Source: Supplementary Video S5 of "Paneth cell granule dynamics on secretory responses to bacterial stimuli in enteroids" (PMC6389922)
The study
The authors grow enteroids, closed three-dimensional cultures of small intestinal epithelium, from C57BL/6 mouse crypts. They inject test substances into the lumen, or add them to the medium outside, and film the Paneth cells. These cells sit at the base of the crypt-like projections and contain granules about 1 µm across that hold antimicrobial α-defensins. The apical cell surface faces the lumen; the basolateral surface faces the medium.

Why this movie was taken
It is the vehicle control for luminal injection of bacterial material. PBS (free of calcium and magnesium) is injected into the lumen of an enteroid at day 3-4 of culture, through a glass needle with a 3-4 µm inner diameter. Single-panel, label-free differential interference contrast (DIC) images in grey, with no fluorescent marker, from a confocal microscope with a 20x water objective at 37 °C. Scanned at 15 frames/s; the printed clock (h:mm:ss) runs from 0:00:00 to 0:03:00. Scale bar 10 µm.

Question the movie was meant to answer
What, if anything, happens to the Paneth cells and their granules when PBS is injected into the lumen?

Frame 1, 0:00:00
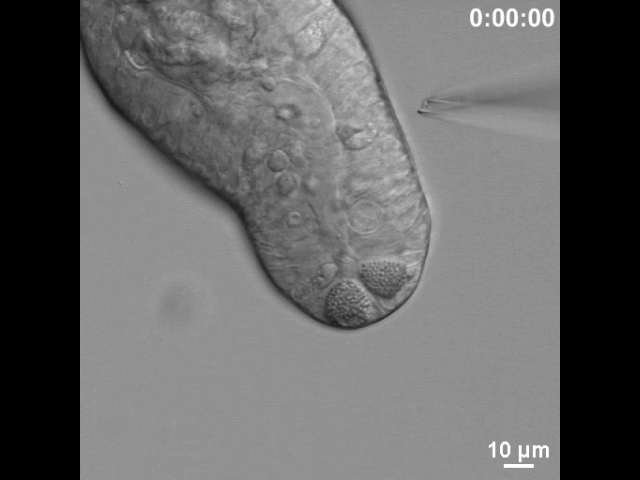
This is a crypt-like bud of a small-intestinal enteroid, a single layer of columnar epithelial cells around a closed lumen. Stem and progenitor cells in such buds renew the wall, and Paneth cells at the base protect the niche. Paneth cells store α-defensins in dense apical granules. In earlier work, cholinergic or bacterial stimuli make them fuse these granules with the apical membrane and discharge them into the lumen, partly through a rise in cytosolic calcium.

At the start, the Paneth cells are resting and loaded. Two at the blind tip are packed with granules, which refract strongly enough to stand out in DIC without a label, and their granule masses converge on the narrow end of the lumen. A smaller neighbour holding a few granules may be a third, less mature or cut off-centre. The wall is intact with a smooth basal outline, and the lumen widens away from the tip, where the rounded bodies and debris are probably shed cells.

The needle is still in the medium beside the basal surface, so this is the pre-injection baseline. PBS will test whether puncture, pressure and fluid alone, without bacterial material, provoke secretion. Lost granules, or granule contents appearing in the lumen, would be the sign.

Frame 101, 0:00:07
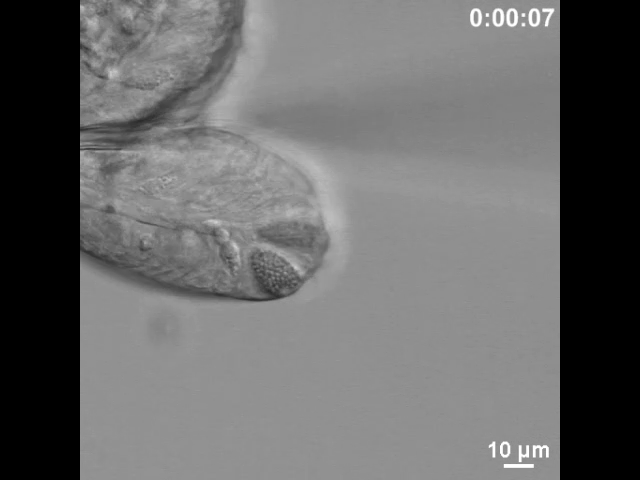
The epithelium is responding passively to mechanical load, with no sign yet of secretion. The needle first dents the lateral wall from its basal side. The columnar cells then fold inward around the shaft, and by 7 s the bud has bent sharply and its tip has swung round. Cell-cell junctions and cortical actomyosin probably let the sheet bend this far as one piece without tearing. The opposing apical surfaces are pressed together, so the lumen near the tip narrows to a thin line. There is no swelling to show that PBS has entered, and I cannot tell whether the wall has been pierced or only pushed in.

One Paneth cell still holds a tightly packed granule mass. Its neighbour looks narrow and smooth, but the bud has tilted and this cell has probably been squeezed and left the focal plane. Its granules were clear only about 0.3 s earlier, too short a time for a full granule store to empty, and no granule material appears in the lumen, so I would not call this degranulation.

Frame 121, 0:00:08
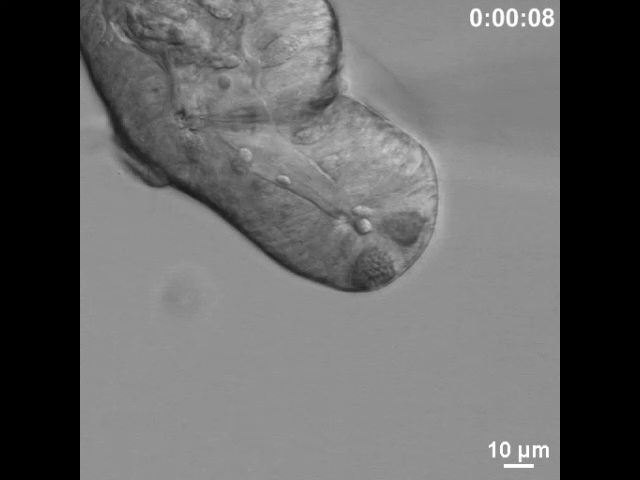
The epithelium recoils elastically and is then pushed again. Within about a second the deep fold opens into a shallow notch and the bud swings back as one continuous sheet, probably because stored tension in the cortex and junctions is released as the wall slips back along the shaft. By 8 s the needle shifts the bud a second time, by only about 7 µm, and its tip appears to lie in the lumen near the far wall, with a little debris around it. The wall has therefore probably been pierced; the focus shifted in between, so the moment of entry is unclear. The load reaches the opposite flank too: its wall now bulges, and a faint spike projects from it along the needle's line, so the tip may have pressed on or crossed that wall.

The opposing apical surfaces have begun to separate, leaving a clear wedge that tapers toward the blind tip. This could be early PBS filling or simply release of compression.

Both tip Paneth cells keep their granule masses. The squeezed neighbour is again broad and dark, though its granules are blurred, which supports distortion and defocus over degranulation. The rounded bodies at the apical junction were there before the recoil, so they are not evidence of new secretion.

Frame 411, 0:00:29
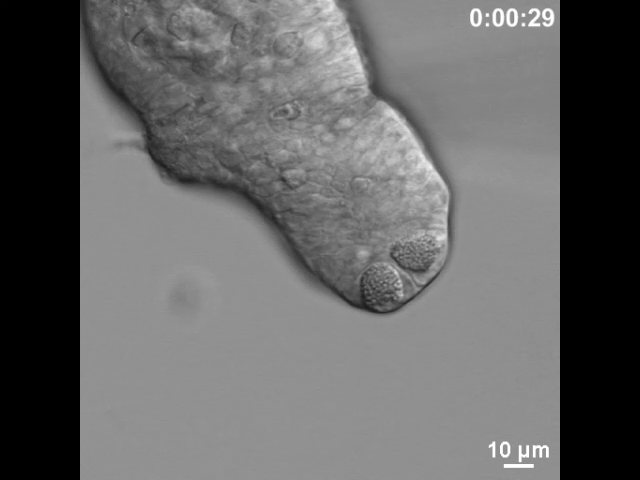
The two tip Paneth cells remain loaded and show no secretory response in the first 20 s or so after the needle appeared to enter. The bud first swings back from the second push, then individual granules come into sharp focus in both cells. The neighbour that looked blurred is densely filled, confirming that its earlier change was distortion and defocus. Both masses keep their packing through 29 s, with no obvious gaps or swelling granules. A thin, granule-free cell between them is probably a stem cell, judging only by position.

The tip moves outward by about 7 µm and becomes narrower and more angular, mostly by 19 s, with little change afterwards. The Paneth cells shift with the tip, so this is probably the sheet settling under needle tension. The bulge and spike on the far flank persist along the needle's line.

Most of the interval is focused within the epithelium, but at 27-28 s the focal plane briefly returns to the lumen. There it is still only a narrow wedge, shed cells lie where they were, and the rounded bodies at the apical junction look unchanged. So the bud shows neither clear PBS filling nor discharged material so far.

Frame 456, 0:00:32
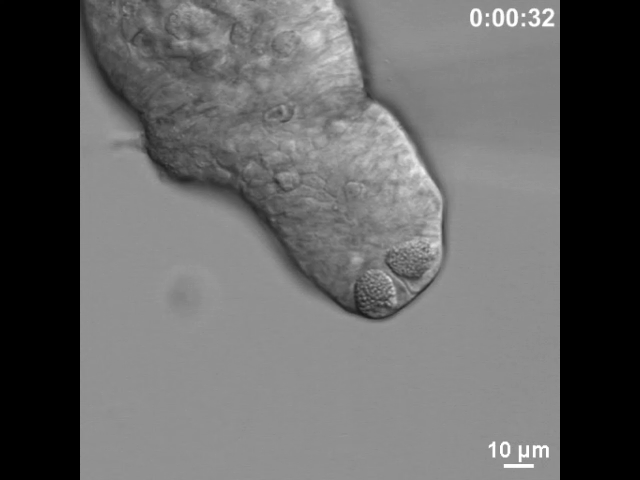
The epithelium is being loaded again, and the Paneth cells are still holding their granules. Around 31-32 s the needle pushes once more, dragging the whole bud about 17 µm along the needle's line and toward the tip within a second; it springs back to within 2-3 µm of its place in under a second. The granules stay sharp and keep the same pattern as both masses travel together, so this is real movement of the tissue and not just a change of focal plane. Nearby debris in the gel is dragged along by about half as much, as expected if the surrounding matrix is pulled too.

At the height of the push the needle's tapered end lies in the lumen close to rounded, probably shed cells, short of the far wall, which forms a smooth outline around it. This makes luminal entry more convincing and weakens my suggestion that the needle crossed that wall, although the small spike outside it is unexplained. The quick, nearly complete return fits an elastic sheet and gives no sign of lasting PBS inflation.

Both granule masses keep their size and tight packing, and no plume of granule material appears in the lumen. So nothing yet suggests that puncture or handling triggers exocytosis.

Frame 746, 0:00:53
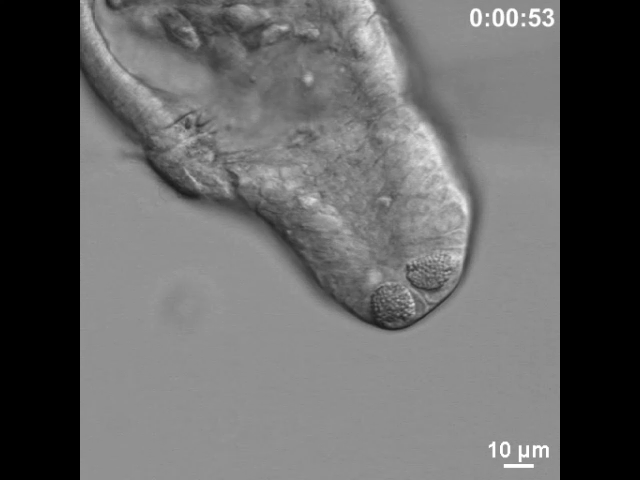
The lumen is now inflating, most likely because PBS is entering under pressure, so this is the first real test of the vehicle. Until 38 s the needle still shifts the bud back and forth by 5-9 µm, and the tissue then lies still. From about 43 s a clear space opens near the needle and enlarges steadily, pushing shed cells away from the tip. The bud widens by about 10 µm at the needle level, and the flank wall beside the opened lumen resolves as a thin layer. The gradual, sustained rise favours filling over a focus change, though some refocusing contributes.

The epithelium yields without visible rupture, so its junctions probably hold. The wall stays puckered along the needle's line, perhaps because the needle tethers it there.

The Paneth cells ride outward about 6-7 µm with the tip. Their granule masses become slightly shorter, which fits stretch or tilt, but remain densely packed, with no granule loss or plume. Stretch activates calcium channels in other epithelia, yet here it has produced no visible secretion so far.

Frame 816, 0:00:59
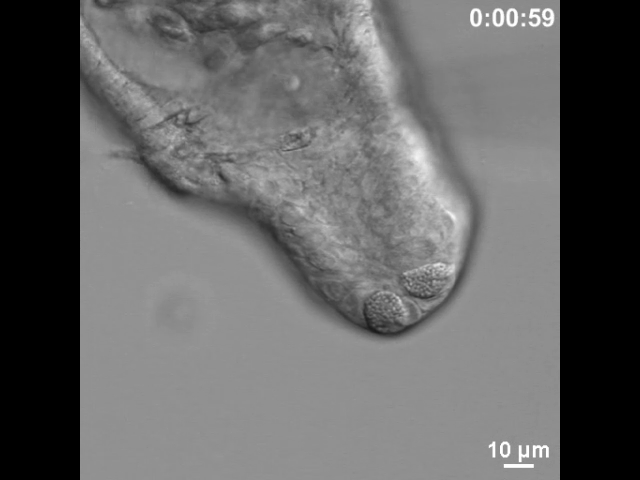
The epithelium is holding its new, distended shape, and the Paneth cells are holding their granules. The clear luminal space opened earlier persists, with shed cells still displaced away from the tip. The bud does not widen much further, so filling has probably slowed or stopped. The lack of collapse suggests that the wall and the needle seal are not leaking rapidly.

Both Paneth cells drift together by about 3-4 µm, mostly outward, as the tip shifts slightly. This is probably residual stretch or tilt of the sheet, since they move with the neighbouring granule-free cell. Wall cells now show their outlines because the focal plane has moved onto them, which also alters the shading of the granules and exaggerates any shape change.

One granule mass looks a little flatter and more wedge-shaped, but both remain densely packed, with no gaps or discharge. That argues against a rapid secretory response to luminal PBS or distension, although a slower response remains possible.

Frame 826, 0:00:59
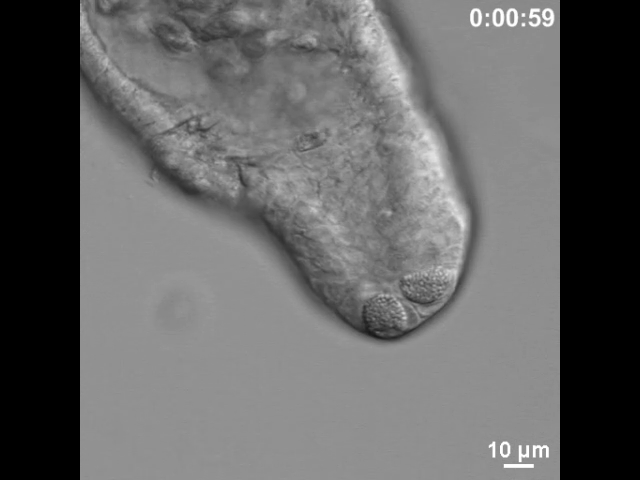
The epithelium is being pulled and then released, most likely because the needle is withdrawn. For a fraction of a second the whole bud is dragged about 10 µm toward the needle side and the wall there is drawn outward. The sheet then recoils. The indentation on that wall smooths out, and the spike beyond the opposite wall shrinks to a small remnant. This supports the earlier idea that the needle tethered the tissue, and suggests the spike depended on it. The main body settles about 5 µm toward the needle side, while the tip returns almost to its starting place.

The clear lumen stays open and the wall does not collapse, so any puncture has probably been closed or plugged by neighbouring cells, or leaks too slowly to show yet.

Both Paneth cells ride through the tug with their granules densely packed. The flattened mass becomes rounder again, supporting stretch or tilt over granule loss, and no discharge is visible.

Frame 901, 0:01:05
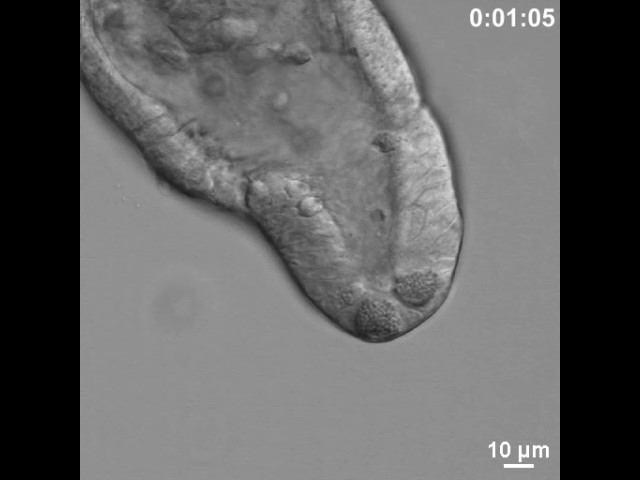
The epithelium is settling into a stable, still-distended shape, and the Paneth cells remain loaded. Within about 2-3 s the focal plane moves into the middle of the bud, showing columnar cells spanning the wall on both sides of an open lumen that narrows to the Paneth cells. The bud then barely changes, and the lumen shows no collapse, so junctions are probably holding the fluid and any puncture is closed or leaking slowly. A shallow notch in the outer wall on the needle side may mark the entry site.

This plane gives the best view yet of where discharge should appear. Both granule masses remain dense, and no plume leaves their apical ends; their darker shading comes with the refocusing. The bodies in and beside the lumen, about 4-8 µm across, are too large for single granules and are probably shed cells or fragments.

A small granule cluster beside one Paneth cell also comes into view, supporting the suspected third Paneth cell, missed earlier because it lay out of plane.

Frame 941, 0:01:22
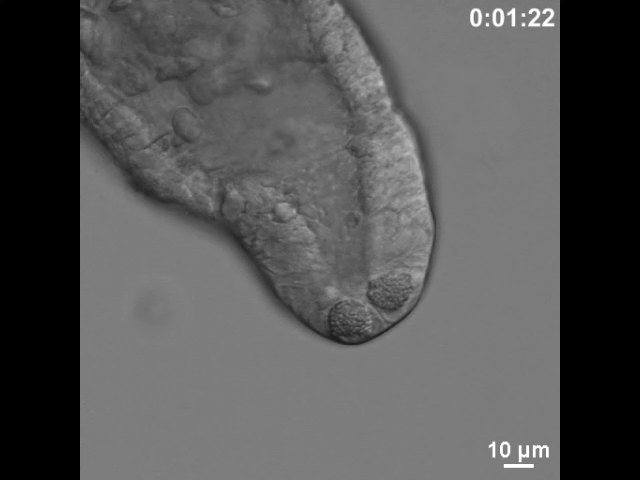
The distended epithelium is holding steady, and its two main Paneth cells remain loaded about 20 s after the needle probably left. The recording skips from 1:05 to 1:20, so events in between are unseen. On either side of the gap the bud keeps essentially the same width and the lumen stays open, as expected if junctions retain the fluid and the puncture is sealed or leaks slowly. The sideways displacement is a change of field, not migration. The luminal fluid is still moving: a rounded body about 10 µm across drifts about 3 µm along the lumen in the two seconds or so after the gap.

Both granule masses keep their size and packing, with individual granules now sharper and a thin granule-free cell between them. The third cell's small cluster is no longer visible. Because the focal plane has changed, defocus is likelier than discharge, but the gap leaves this unproven.

Specks about 1 µm across now appear over the mid-lumen. They are granule-sized, but most lie roughly 30-40 µm from the Paneth apices and stay put while the rounded body drifts, so they are probably apical texture or attached debris brought into focus. From 1:20 to 1:22 no secretion is visible.

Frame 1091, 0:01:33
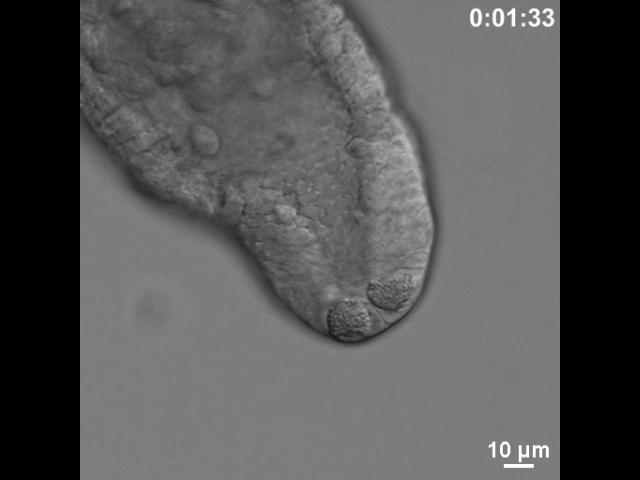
The Paneth cells stay loaded through 1:33, about half a minute after the needle probably left, while the injected lumen remains open and its fluid slowly redistributes. Both granule masses keep their size, position and dense packing, and no plume leaves their apical ends. A delayed response to PBS, stretch or puncture therefore has not appeared so far.

The clearest movement is in the lumen. One rounded body about 10 µm across, probably a shed cell, drifts steadily about 8 µm away from the wall and toward the crypt tip. The epithelium beside it stays still, so the body is free in the fluid. Residual flow or settling could carry it; a slow leak is possible, but the bud does not narrow.

The granule-sized specks farther toward the tip do not follow this drift. That favours texture on the apical surface over freely suspended granules. A slow focus change sharpens cell outlines in the near wall and blurs other luminal bodies, so these are not cellular responses.

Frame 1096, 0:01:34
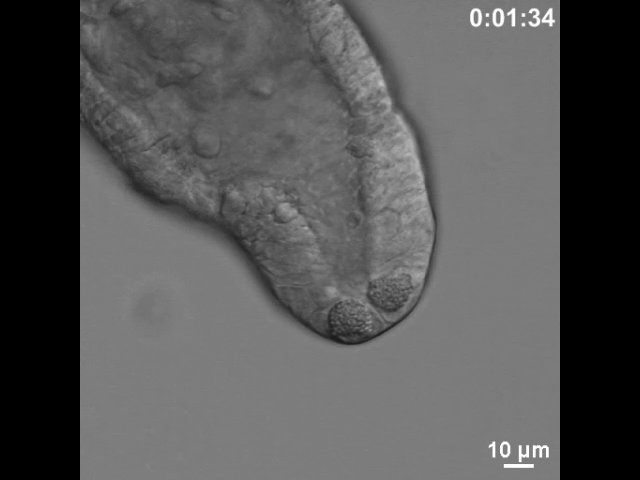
The Paneth cells are still storing their granules, and the epithelium itself has not visibly responded in this fraction of a second. The focal plane drops quickly into a deeper part of the bud, where columnar cells border the open lumen on both sides down to the Paneth cells. The two granule masses change outline slightly, one a little broader and the other a little narrower, but both remain densely packed, as expected of new slices through full cells.

The granule-sized specks fade as the focus leaves the near wall, which strengthens the reading that they were apical surface texture rather than suspended granules. A rounded body about 4 µm across becomes clear beside the lumen wall, roughly 20 µm from the nearer Paneth cell. It was already a faint smudge beforehand and is too large for a single granule, so it is probably a cell fragment or a surface bleb rather than fresh secretion. No plume leaves either Paneth cell.

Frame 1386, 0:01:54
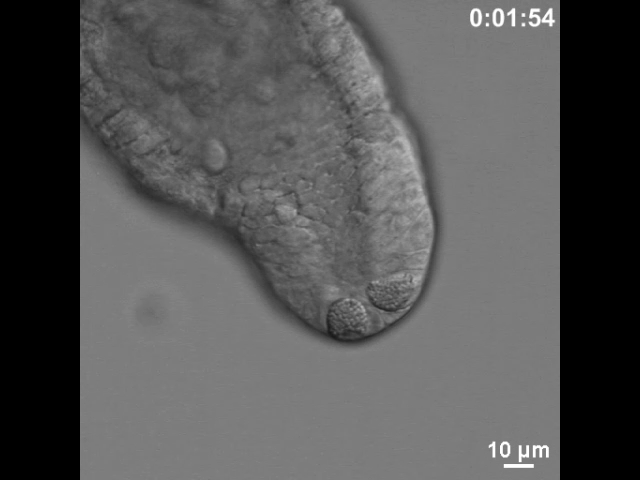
The Paneth cells keep their granules through 1:54, almost a minute after the needle probably left, so a delayed response to PBS or stretch becomes less likely. Both masses remain tightly packed, with individual granules distinct and no plume at their apical ends. One becomes slightly narrower and the other broader and more wedge-shaped, but the focus moves gradually back toward the near wall, so new slices through full cells explain this better than granule loss.

The luminal fluid appears to be coming to rest. The shed cell keeps drifting toward the tip, but covers only about 6 µm in 20 s, less than half its earlier speed, and its long axis turns slightly. Fading flow, or drag near the epithelial surface, could slow it. The bud keeps its width, which argues against a substantial leak.

Polygonal outlines of the near-wall cells emerge, and the granule-sized specks return among them. Their dependence on this plane further supports surface or cell-border texture over released granules.

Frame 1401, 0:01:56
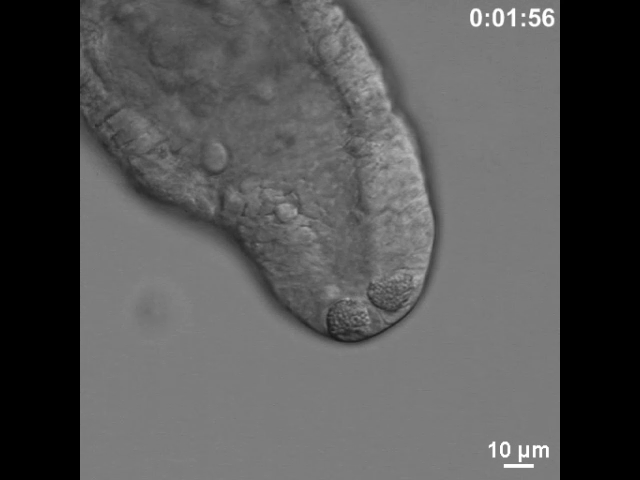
The Paneth cells are still storing their granules, and the epithelium shows no new response in these two seconds. The focus moves back toward mid-bud, mostly near the end of the interval, so the polygonal outlines and granule-sized specks of the near wall fade and the border between columnar cells and lumen sharpens. The granule mass at the very tip broadens slightly and its granules look lighter in the middle, while its neighbour loses its wedge-shaped corner. Both change together with the wall's focus and stay tightly packed, so different slices through full cells explain this better than swelling or loss of granules.

A pale patch about 5 µm across beside the tip cell's apical end becomes clearer, but it was already faintly present and does not spread, so it is not evidence of fresh discharge. The rounded body on the near wall stays sharp as the cell outlines around it fade, so it probably protrudes into the lumen, as a bleb or a cell being shed would. The drifting shed cell barely moves.

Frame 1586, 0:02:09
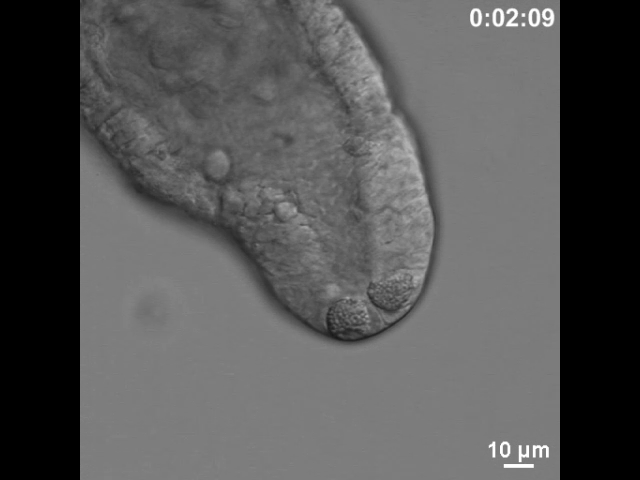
The Paneth cells remain at rest and loaded about 70 s after the needle probably left. The focal plane hardly changes over these 13 s, so this is a cleaner test than the earlier intervals: both granule masses keep their outline, position and tight packing, with no gaps, and the pale patch beside the tip cell's apex neither spreads nor fades. This supports focus changes, not swelling or discharge, as the cause of the earlier shape differences. PBS, stretch and puncture have still provoked no visible exocytosis.

The epithelium keeps its outline and open lumen, so there is no sign of a substantial leak. The shed cell creeps another 3 µm or so toward the tip at about 0.2 µm/s, somewhat slower than the nearly 0.3 µm/s of the previous 20 s. That continues the slowing seen since 1:20 and fits luminal flow dying away, although slow settling along the curved wall is another possibility. The smaller rounded body stays fixed to the near wall, as expected of an attached bleb or a cell still being shed.

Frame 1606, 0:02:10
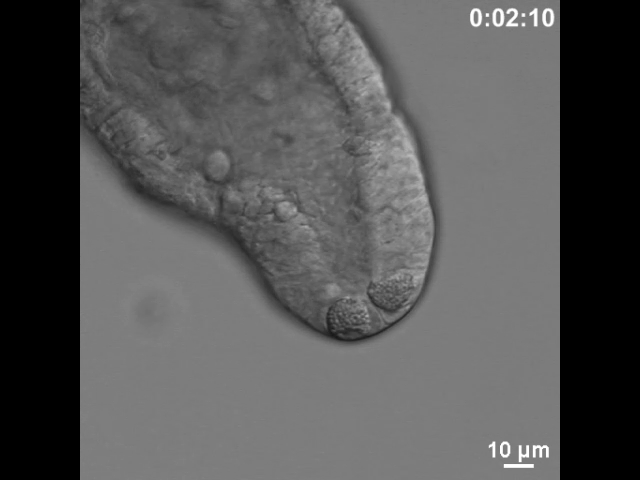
The Paneth cells remain at rest and loaded, and the system does not visibly change over this second. Both granule masses keep their outline and dense packing. The small shifts in granule contrast occur together with slight changes in the sharpness of neighbouring wall cells, so a minor focus drift explains them better than swelling or fusion of granules. No gap opens at either apical end, and the pale patch beside the tip cell does not spread. At this scan rate, sudden loss of many granules should be visible, but fusion of a single granule deep in the pack could be missed.

The epithelium keeps its width and open lumen, and the shed cell stays essentially in place, as its slow creep would predict over so short a time. This adds only modestly to the evidence that PBS, stretch and puncture do not trigger obvious secretion, since one second cannot exclude a slower response.

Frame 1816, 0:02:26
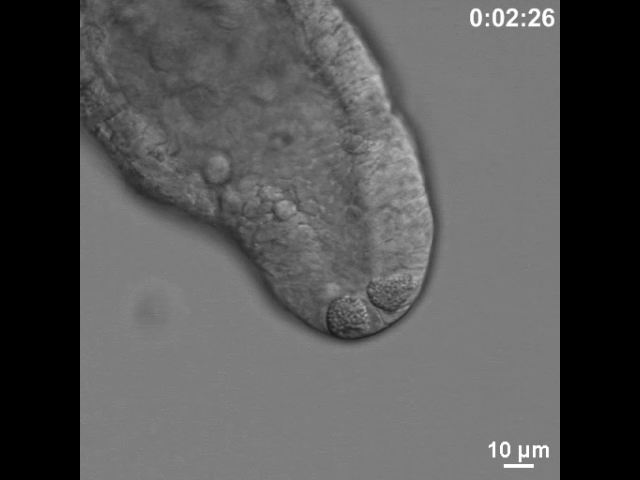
The Paneth cells are still storing their granules at 2:26, nearly 90 s after the needle probably left. Both masses keep their position and dense packing, and no gap or plume appears at their apical ends. The tip cell's mass changes outline by less than 1 µm and the pale patch beside its apex fades a little. Over the same seconds the near-wall cell outlines and granule-sized specks gradually sharpen, so slow focus drift explains these changes better than secretion. A visible delayed response to PBS, stretch or puncture is now less likely, though single fusions could still be missed.

The shed cell has nearly stopped, moving only about 1 µm in 16 s. Its drift has fallen progressively since 1:22, as expected if the flow left by the injection is spent, although the cell may also have settled against the epithelium. The bud keeps its width and open lumen, so the wall is still retaining most of the injected fluid, and the smaller rounded body remains fixed to it.

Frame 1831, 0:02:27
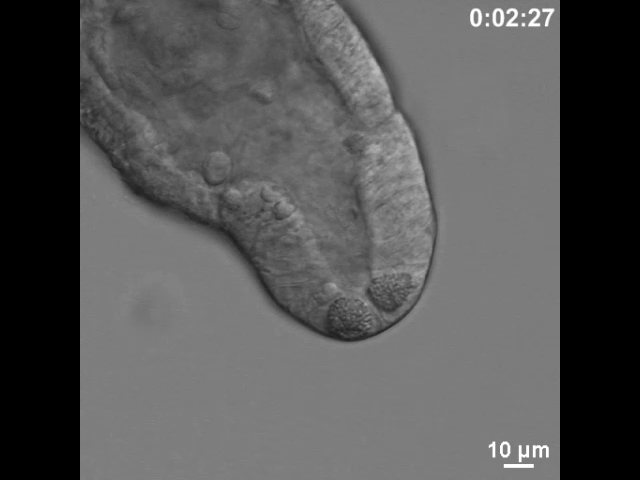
The Paneth cells remain loaded, and the epithelium shows no new response over this second. The focal plane drops back toward mid-bud, so near-wall cell outlines fade and columnar cells again border the open lumen. The tip cell's granule mass looks about 1 µm broader and its neighbour's apical edge changes slightly, but both stay densely packed without a plume. As both change along with the wall's focus, new slices through full cells explain this better than granule swelling or loss.

The pale patch beside the tip cell's apex sharpens in place into a compact rounded body 4-5 µm across, too large for one granule. It is probably a bleb or cell fragment, and its distinct edge argues against a cloud of discharged material. Two similar bodies farther up stay sharp at the apical border of the side wall, so the one I placed on the near wall more likely sits there, as a bleb or a cell being shed would. The free shed cell stays essentially still, and the lumen keeps its width.

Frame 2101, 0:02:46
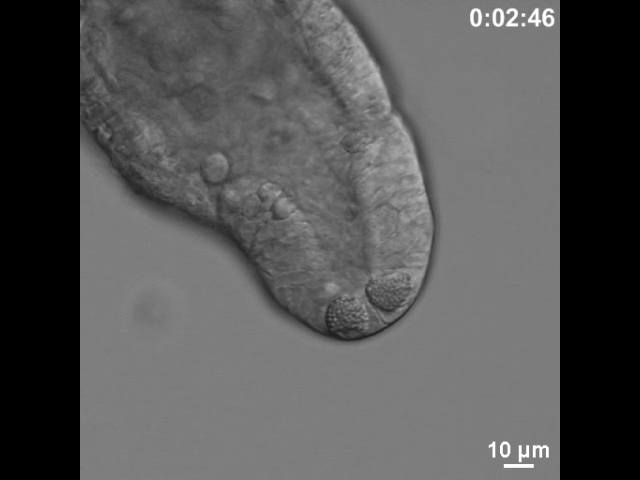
The Paneth cells are still storing their granules at 2:46, about 1 min 45 s after the needle probably left, so a delayed secretory response to PBS, stretch or puncture looks less likely still. The tip cell's granule mass narrows by about 1 µm and its neighbour's becomes rounder, but both stay densely packed, with granules distinct and no plume. These outlines shift gradually as near-wall cell borders, including a polygonal one in the side wall, come into focus, so new slices through full cells explain them better than granule loss. The compact body beside the tip cell's apex blurs in place rather than dispersing, as a bleb or cell fragment would on leaving focus.

The epithelium keeps its width and open lumen, so it is still retaining most of its fluid. The shed cell stays almost still, consistent with spent flow or settling. A third rounded outline emerges beside the two bodies on the side wall, more likely brought in by refocusing than newly shed.

